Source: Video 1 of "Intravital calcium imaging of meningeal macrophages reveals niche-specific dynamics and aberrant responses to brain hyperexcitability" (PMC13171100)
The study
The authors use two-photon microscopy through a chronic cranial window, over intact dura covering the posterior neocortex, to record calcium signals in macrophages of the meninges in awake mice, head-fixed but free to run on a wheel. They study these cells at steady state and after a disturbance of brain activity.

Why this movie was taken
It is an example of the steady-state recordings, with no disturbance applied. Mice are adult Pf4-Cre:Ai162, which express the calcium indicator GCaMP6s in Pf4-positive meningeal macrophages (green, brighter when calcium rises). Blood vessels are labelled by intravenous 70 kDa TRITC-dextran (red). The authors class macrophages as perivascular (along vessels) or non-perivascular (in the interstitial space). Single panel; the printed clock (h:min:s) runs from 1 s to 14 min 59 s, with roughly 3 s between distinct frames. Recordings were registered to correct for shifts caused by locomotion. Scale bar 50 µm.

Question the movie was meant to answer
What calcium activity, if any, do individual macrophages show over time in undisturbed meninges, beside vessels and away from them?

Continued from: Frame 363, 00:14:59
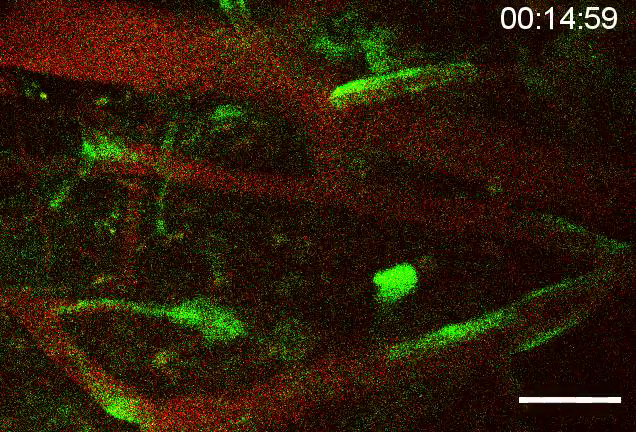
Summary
Resident macrophages of the dura raise and lower calcium, reported by GCaMP6s, without any imposed disturbance. Early on, perivascular cells at the bend, lower vessel, junction and large vessel rose and fell at different times (0:01 to 1:55). Several then rose within about 40 s of each other (3:09 to 3:48) and declined cell by cell. The large-vessel cell fired ten short spikes at uneven intervals across the movie. In the interstitium, the branched structure beside the large cell flared briefly at 1:06, 6:34 and 10:03, and a separate rounded cell rose at 6:44, staying raised with repeated swings for about two and a half minutes. After a quieter period, activity surged from 11:00: the branches, the long lower-vessel cell, the bend cell with the large cell's process, then the junction cell. Several perivascular cells stayed high for minutes while others fired briefly. By 14:59 most were easing, while the long lower-vessel cell and the rounded cell stayed high. Brief rises probably reflect store release, and long ones continued entry or repeated release. In wounded zebrafish, both stores and other calcium sources probably contribute to macrophage transients [PMC13206805], but this movie shows neither mechanism. Focus changes may have added to the late surge.

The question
The movie answers this partly. It clearly shows that undisturbed macrophages have calcium activity in both niches, that single cells signal repeatedly, and that timing is mostly independent. Beside vessels, the junction cell is bright at 6:38, dim at 11:09 and bright again at 12:21; the lower-vessel cell is dark at 6:38 and bright at 11:09. Away from vessels, the rounded cell is faint at 12:21 and intense at 14:59, while its position barely changes. Responses last from seconds to minutes. The movie cannot show whether the niches differ in rate, because few cells are visible and some span both. Nor does it reveal triggers, and running was not displayed.

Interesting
1. Calcium spreads within single cells at very different paces. In the branched structure it went from stalk to bulbous end within about 3 s (10:03 and 11:00); it ran down the large cell's process at roughly 5 µm/s (11:27 to 11:36) and along the junction cell at 2 to 3 µm/s (11:53 to 12:17). Regions of the large cell also rose separately, which could allow local responses if it is one cell; moderate confidence. Sparse membrane labelling with fast volumetric imaging would test it.

2. The large-vessel body and a compact cell about 35 µm away fired within about 3 s of each other near 12:20, 13:17 and 14:14, with the leader changing. Each also fired alone (the body at 8:37, the compact cell at 6:22 and 12:56). They may share a local cue such as ATP; low confidence. Longer recordings compared with time-shuffled traces, an ATP sensor and purinergic blockers would test it.

3. Activity became widespread after 11:00, with long perivascular plateaus. This could follow running, vessel-wall movement or arousal; low confidence, because vessel outlines also changed. In head-fixed mice, wheel running scales, shears and shifts the meninges toward the skull [PMC10942541], which could act on the cells or simply move them through focus. Simultaneous wheel and vessel-diameter records, with a calcium-insensitive fluorophore in the same cells, would separate signalling from focus.

